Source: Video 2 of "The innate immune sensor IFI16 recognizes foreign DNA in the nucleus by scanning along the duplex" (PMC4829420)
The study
The authors use bulk fluorescence assays and single-molecule imaging to ask how the human innate immune sensor IFI16, a DNA-binding protein, assembles into oligomers on double-stranded DNA, and how nucleosomes affect this.

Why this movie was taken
It belongs to the experiments that image IFI16 directly on long, bare DNA. There are no cells: purified human IFI16, made in E. coli and labelled with the dye Cy5, is supplied at 3 nM in buffer with 160 mM KCl. Lambda-phage DNA (48.5 kilobase pairs, no nucleosomes added) is fixed to a coated coverslip by one biotinylated end and kept stretched by constant flow from left to right. Imaging is by near-TIRF fluorescence microscopy. The signal reports Cy5-IFI16; the DNA was stained only at the end of measurements. Single panel. The printed clock runs from 0.0 to 493.0; its unit is not shown but is probably seconds. Many file frames are repeats. No scale is given.

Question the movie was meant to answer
How do IFI16 molecules behave on a stretched DNA molecule over time, in position, movement and brightness, while more protein is supplied?

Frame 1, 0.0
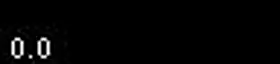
The system is a human DNA sensor meeting one long molecule of naked DNA. IFI16 carries two HIN domains, which other work shows grip the sugar-phosphate backbone with little regard for sequence, and a pyrin domain through which bound copies contact each other. In bulk studies it assembles cooperatively into filaments on long duplexes and poorly on short ones. In cells, such assemblies are thought to act as the platform that turns detection of foreign DNA into an innate immune signal.

Here a single lambda DNA, 48.5 kilobase pairs and free of nucleosomes, is held by one end and pulled straight by flow, offering thousands of overlapping binding sites. At 3 nM, IFI16 should arrive a few molecules at a time. The experiment can therefore ask whether bound protein stays put, slides along the duplex or drifts with flow, and whether clusters grow by capture from solution or by molecules meeting on DNA.

At clock 0.0 no Cy5-IFI16 is detectable, even in the close-up, so no visible cluster has formed. The DNA is unstained and cannot be seen. Free protein in solution would probably move too fast to register as a spot, and a lone, dim bound molecule could be missed at this display contrast.

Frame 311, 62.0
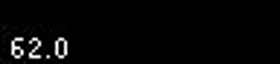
The DNA has not yet built up lasting IFI16, but at least one bright body has already visited. The field is dark from clock 0.0 to 62.0 except between 24 and 26, when a compact spot appears about two-thirds of the way along the field, shifts slightly against the flow, and is gone at 27. The unseen DNA cannot confirm whether it touched the duplex or the glass. Its brightness suggests several labelled copies together, so protein was not wholly absent; the brief stay suggests that not every contact holds.

The long silence on either side cannot be read as slow nucleation. Lambda DNA offers so many overlapping sites that 3 nM protein, if fully delivered and binding efficiently, would be expected to land more often. The simplest guess is that most IFI16 is still travelling through the flow cell. Alternatively, single molecules may land and leave too briefly, or glow too dimly, to show at this contrast. The manner of lasting appearance will help: arrivals at many positions at once would favour delayed delivery, whereas rare, isolated spots that then brighten would fit limiting nucleation.

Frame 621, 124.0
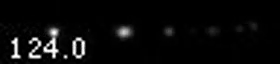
IFI16 has now reached the DNA and is moving along it, mostly with the flow. Faint spots show from about 68 to 70, two are clear at 83, four at 93, and by 124 at least six lie in a row that marks the unseen duplex. Such rapid loading at many positions, with glass contacts starting in the same period, favours delayed delivery over slow nucleation as the reason for the early silence.

One spot enters near the presumed tether at 79 and by 98 has moved about a quarter of the occupied length downstream, to the brightest assembly; others run on toward the free end. A stuck spot off the DNA line holds its place from 103 to 116, so this is not stage drift. The bright spot now nearest the tether appears fully formed at 100 and steps both ways before advancing. That mixture fits thermal sliding along the backbone with a downstream bias from flow, though unbinding and replacement remain possible.

The brightest assembly gains abruptly at 91 without its neighbours dimming, so an already assembled body may have landed there. Two neighbours at 103 later give way to one compact spot, which suggests meeting on DNA as well. Downstream spots are dimmer, perhaps because they hold fewer copies or the looser free end strays from the illuminated layer.

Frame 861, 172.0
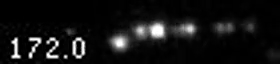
IFI16 reaches the DNA both as small mobile spots and as ready-made bright bodies. The clearest case is between clock 171 and 172: a bright cluster appears in a single view just downstream of two spots that remain beside it. The signal there more than triples while neither flank loses any, so fusion of those spots, or arrival of the next assembly by sliding, cannot supply it. Most probably a preformed oligomer landed from solution. Another spot appears on bare DNA at 153 in the same way, and the bright particle just off the DNA line, likely stuck to the glass, lands at 148 and then holds still. Such bodies therefore reach both DNA and glass.

Between landings, IFI16 moves. The spot nearest the tether lingers until 137, runs downstream by roughly a seventh of the occupied length in about six clock units, and reaches the glass-stuck landmark near 158. The brighter spot ahead of it advances, then nearly stops beyond the landmark. The net direction is downstream, although single steps go both ways, so flow probably biases thermal sliding. Dim spots continue to appear on the upstream DNA, consistent with ongoing loading.

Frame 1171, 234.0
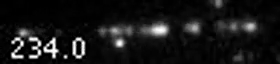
The main IFI16 cluster has nearly stopped travelling, but it is not sealed: it appears to release a piece that runs downstream. From 172 to 234 the cluster stays about the same distance beyond the glass-stuck landmark, shifting only slightly, perhaps because many HIN domains now grip the backbone at once. It brightens and lengthens around 219 to 222; at 223 a compact body stands apart at its downstream edge, and by 234 this has moved about a quarter of the way to the free end. It may be a detached part of the cluster, or a mobile assembly that landed on it or passed through. Another assembly farther along slides to the free-end region over the same interval, so flow still seems to carry the smaller bodies.

The dim upstream tail by 224 to 234 fits added subunits extending a filament, but close neighbours or sliding during exposure could look the same, and saturated signal hides any gain in copies.

Dim spots appear upstream by 234, consistent with continued loading. The most downstream spot brightens in place, perhaps a second growing cluster near the free end. Several off-line spots stay only briefly, probably glass contacts. The blur at 182 is defocus, not dissolution.

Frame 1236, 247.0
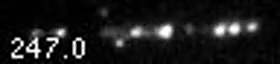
IFI16 assemblies are still mobile along the DNA, and a new bright one joins them from outside the row. The body that left the main cluster slides on toward the free end from 234 to 244, then reads as one compact, brighter spot at 245 to 246. At 247 a second bright spot stands just beyond it. It appears in a single view, while the first keeps its brightness and the terminal spot loses none, so this is not a merger coming apart; most probably another preformed IFI16 assembly has landed from solution.

Upstream, a spot beside the glass-stuck landmark smears at 243, then reappears compact and nearer the main cluster. Meanwhile that cluster's dim tail changes shape within a few clock units, so my filament-extension reading weakens: mobile IFI16 probably made much of it.

The main cluster also creeps slightly downstream of the fixed landmark, so it is slowed rather than locked, perhaps by many HIN contacts. Small bodies have travelled mostly downstream, which favours a flow bias on top of thermal sliding, although any single track could still be a random walk.

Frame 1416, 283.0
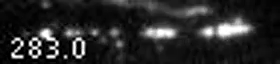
IFI16 is gathering into two larger, longer-lived tracts on the DNA, fed by both landings and meetings. Near the free end, the two bright assemblies touch by 248 to 250, join by 253 and form one compact body by 259. Two bodies that each held several copies have thus come together, perhaps locked by pyrin contacts. Another bright assembly then appears just upstream in one view, between 264 and 265, without loss from either neighbour, so it probably landed rather than split off. A second such arrival comes near the tether at 273 and creeps downstream. At 281 a spot appears in one view against one side of the terminal tract: more landed material, on the DNA or the glass beside it. The terminal spot closes in until it is hard to separate from the elongated tract at 283.

The main cluster also lengthens, mostly upstream. If it is one particle, the spot beyond the glass-stuck landmark approaches stepwise from 259 and joins by 277. The lumps then visible suggest assemblies packed side by side, though a continuous filament could hide beneath saturation. Its downstream edge barely moves, consistent with many HIN contacts slowing it.

Small spots keep appearing upstream, so loading probably continues. The off-line streak at 283 is probably passing material, not part of this DNA.

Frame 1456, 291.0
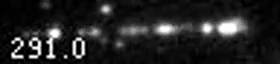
IFI16 is still rearranging, and one of the mergers I described has already come apart. The upstream lump separates from the main cluster by 284 to 286, leaving a dimmer body beside a compact bright one. That tract was therefore at least partly crowded assemblies rather than one continuous filament; contact on DNA evidently does not guarantee a stable pyrin-mediated joint.

The dimmer body elongates as a small spot from upstream apparently joins it, making a patchy band by 291. Faint signal also appears just downstream of the main cluster, either shed from it or newly landed. The bright assembly nearest the tether advances downstream in uneven steps while glass-stuck spots hold still, so it probably slides along the duplex, perhaps biased by flow.

The main cluster, its downstream neighbour and the terminal body barely shift, consistent with size slowing sliding. The terminal tract looks slightly shorter, from compaction, loss of copies or free-end movement; saturation hides which.

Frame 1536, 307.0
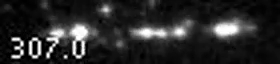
IFI16 clusters are breaking up and condensing on the same DNA while another large body arrives. The long-lived main cluster divides into two by 296; its downstream part shifts toward the free end while the signal between spreads and dims. This weakens my view that many HIN contacts made it durable: size may slow sliding, but does not guarantee cohesion. Meanwhile, the patchy upstream band contracts into a compact, bright body by 299, probably as mobile oligomers meet, then creeps downstream until it nearly touches the remnants by 307.

The terminal body's upstream neighbour edges closer and is no longer separate by 305 to 307, suggesting a merger, although detachment is possible and saturation hides any gain.

Nearer the tether, a very bright cluster appears between 306 and 307 where only dim signal lay. The assembly just upstream keeps its place and brightness, so it did not split or slide to make this. Nothing else nearby dims, so a preformed IFI16 oligomer most probably landed there from solution. Large clusters on this DNA can therefore be delivered whole as well as built by meetings. Glass-stuck spots stay put, so these movements are not drift.

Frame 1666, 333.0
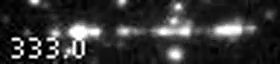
IFI16 keeps condensing on the DNA, but arriving assemblies do not all fuse on contact. At 310 another bright body lands just downstream of the large cluster near the tether, in one view and without dimming its neighbours; it then remains separate from the cluster to 333. From upstream, a smaller assembly approaches the cluster and joins it between 316 and 320; by 324 they are one compact body. A second follows the same path but stops just short. The large cluster has jittered no more than the glass-stuck spots since it landed, whereas the similarly bright main cluster of clock 172 kept shifting. Size alone therefore explains this stillness poorly, and contact with the glass is a good candidate.

The two touching bodies of the middle group merge by 311 to 316, then creep downstream while glass-stuck IFI16 beside them holds still. By 333 a nearly continuous band links them to the next cluster, perhaps side-by-side packing, since similar bands have come apart. Repeated downstream travel here favours flow-biased sliding, without excluding random motion.

The terminal tract lengthens after 324, and small spots refill the cleared upstream stretch, consistent with continued loading. The earlier landmark has faded gradually to near background by 329, as bleaching would do, so older clusters may hold more protein than they show.

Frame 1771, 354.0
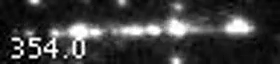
IFI16 is still being added at the free end, while the middle of the DNA shows meetings that do not lock. The terminal spot joins its neighbour by 336. At 338 that tract gains a bulge on one side of the DNA in a single view, with new signal and no loss alongside, and the bulge then stays in place. Another IFI16 body has probably landed against the tract, on the DNA or on the glass beside it; folding would rearrange signal rather than add it. By 354 the tract's upstream edge has pulled in to leave a shorter, compact body, so some packing through pyrin contacts remains possible.

In the middle, a second body arrives in one view at 340, beside a glass-stuck spot, again without loss from its flanks. The band resolves into separate bodies at 344, reads as continuous at 347, then separates again, which supports mobile neighbours crowding over one stable filament. Its downstream part becomes compact and hard to distinguish from the glass-stuck spot; surface contact may be holding it there. Crowding now hides which middle body is which, so their positions no longer test flow bias.

Near the tether, the large cluster and its downstream neighbour stay close but separate: proximity alone has not fused them.

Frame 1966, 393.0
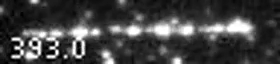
IFI16 now occupies nearly the whole duplex, but as separate assemblies rather than one continuous filament. Nearest the tether, isolated dim spots become a crowded row by 393, consistent with continued loading from solution. Total signal on the DNA nevertheless stays nearly level from 354 to 393, so new arrivals are balanced by bleaching or loss, or hidden by saturation. Just downstream, the large cluster and its neighbour keep their positions and gap as steadily as spots stuck on glass, so surface anchoring is likely, though many HIN contacts may add to it.

I suggested surface contact was holding the downstream middle body; it instead moves off toward the free end while the adjacent glass-stuck spot stays put, so any such hold was temporary. Just upstream, a patchy body becomes a bright cluster in essentially one view at 373. Neither flank dims, so another assembled IFI16 body probably landed there, rather than mobile copies gathering; it remains distinct from the departing body afterward.

The terminal cluster appears to join dimmer upstream signal at 374 to 380, but a separate neighbour is visible again by 393: crowding there has not produced a lasting pyrin-linked joint. More off-line spots collect, probably IFI16 on glass.

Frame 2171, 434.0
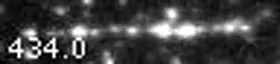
IFI16 is redistributing along the DNA: the terminal cluster loses signal while the two middle bodies grow. From 407 to 434 the free-end assembly fades by about a fifth and breaks from a compact body into several spots. The large cluster near the tether also dims, by about a tenth, so bleaching probably explains part of the loss; dissociation, sliding away or the free end leaving the illuminated layer could explain the rest.

The middle bodies, joined by several smaller assemblies after 407, form one long tract at 416 to 420. Much of their gain comes in one view at 420, along one side of the downstream body and without loss nearby, so newly landed IFI16 is the likelier source. A faint, nearly continuous signal links the middle to the free end from 420 to 427, but it does not show material sliding upstream against flow. The two middle bodies are distinct again by 434: even large assemblies can meet without locking.

Nearest the tether, the crowded row gathers into a band by 400, then breaks up, leaving one bright spot by 434. The large cluster just downstream holds still, still probably anchored or heavily slowed.

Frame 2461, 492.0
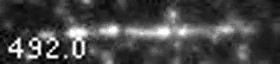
IFI16 is still exchanging neighbours on crowded DNA, and as the recording nears its end it has not settled into one stable filament. The two middle bodies join into a single tract by 458 to 463, part by 473, and the downstream one is small by 492. The upstream one is by then the bright end of a long band, probably because the patchy assembly on its tether side spread or slid toward it. Earlier bands came apart, so I would not call this one a filament.

The free-end signal recovers by 444, lengthens by 453, then fades. Bleaching alone cannot reverse, so reloading or free-end movement through the illuminated layer must contribute; a new body does land beside the DNA just upstream at 439.

Near the tether, the first spot fades by 453. A small assembly beyond the large cluster brightens abruptly at 470 while its neighbours lose nothing, so it probably captured an assembled body from solution. Loading thus continues, yet the total signal on the DNA falls through this interval: bleaching or loss now outpaces it. The large cluster holds its position. The glass-stuck spot beside the middle bodies also dims by 492, so some late downstream fading may be focus or bleaching.

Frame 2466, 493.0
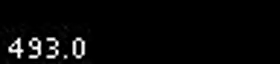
IFI16 has almost certainly not left the DNA. Between clock 492 and 493 every signal disappears at once: the large cluster near the tether, the middle band, the free-end material, the glass-stuck spots and even the diffuse background. Unbinding could not clear DNA, glass and solution together in one step, and earlier losses on the DNA were local or gradual. Cy5 excitation or acquisition probably stopped, so this frame says nothing about IFI16 stability.

The last informative state is therefore clock 492: several separate IFI16 assemblies crowded along one duplex. Over the movie, small spots loaded at many positions and moved along the DNA, probably by thermal sliding biased downstream by flow. Many of the brightest bodies instead appeared whole in a single view, probably landing as preformed oligomers, and brighter assemblies tended to take smaller steps. Some meetings lasted and others came apart, consistent with pyrin contacts that hold better once enough copies engage. Whether any tract was a true continuous filament remains unresolved here.

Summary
IFI16 loads long, bare DNA in two ways: small spots land and move along the duplex, and bright bodies arrive already assembled. Other work gives the parts: HIN domains bind the DNA backbone transiently, which lets IFI16 diffuse along the duplex and find partners, and pyrin domains join bound copies into stable assemblies [PMC10085679]. Apart from one bright visitor at 24 to 26, the field stays empty until about 68, probably while most protein is still being delivered. Spots then load quickly, with at least six in a row by 124.

Small assemblies rearrange throughout, mostly drifting downstream. Bright bodies appear in single views without loss from their neighbours, for example at 172, 247, 265, 307, 310 and 373, so preformed oligomers probably landed. Meetings on the DNA add to this: two bodies near the free end join at 253 to 259, while other contacts come apart at 284 to 286 and 296. By 393, separate bodies crowd nearly the whole duplex. Total signal stops rising after about 350 and falls late, as bleaching or loss overtakes loading. The blackout at 493 is almost certainly the end of illumination or acquisition, not unbinding.

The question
The movie answers this partly. IFI16 assemblies change position along the DNA while glass-stuck spots hold still (148 to 172, 284 to 291). Movement from 70 to 300 has a clear net downstream bias, with steps in both directions. In the companion movie without flow, one IFI16 wanders back and forth with no net drift, although salt and protein concentration also differ. Thermal sliding biased by flow fits both. Brightness grows largely by sudden jumps, consistent with capture of assembled bodies, and partly by meetings on the DNA. Brighter assemblies tend to take smaller steps, but large clusters can still move and divide (296).

The movie does not settle the mechanism. Identities are lost once the DNA is crowded, so sliding cannot always be told from unbinding and landing. Saturation and bleaching prevent counting copies, and one DNA gives no size threshold for slowing. Whether any tract is a continuous filament is unresolved.

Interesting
1. Many of the brightest clusters arrive whole, and similar bodies land on the glass beside the DNA. Some IFI16 may therefore oligomerise in solution or on upstream surfaces before it meets this duplex. I am confident of the sudden arrivals, less of where they formed. Measuring spot brightness on bare glass, and repeating with freshly spun or pyrin-mutant protein, would test it.

2. Assemblies can meet without fusing, and tracts that look continuous come apart (283 to 286, 420 to 434). Completed IFI16 filaments are reported not to dissociate [PMC10085679], so these tracts were probably crowded neighbours. A lasting joint may need correctly oriented or sufficiently numerous pyrin domains. Two-colour IFI16 would show whether partners mix or merely touch.

3. The large cluster near the tether lands at 307 and then jitters no more than glass-stuck spots, whereas the similarly bright cluster of 172 kept shifting. I favour contact with the glass over size alone, with moderate confidence. Doubly tethered DNA held away from the surface, with copy number calibrated, would separate these.

4. The occupied row ends at about the same place from 130 to 393, so heavy loading causes no obvious shortening. The sideways bulge at the free end appears in one view at 338 as added signal, which points to a body landing alongside rather than folded DNA. My confidence is low because the DNA is unseen. Labelling the free end and reversing or pausing flow would test this.

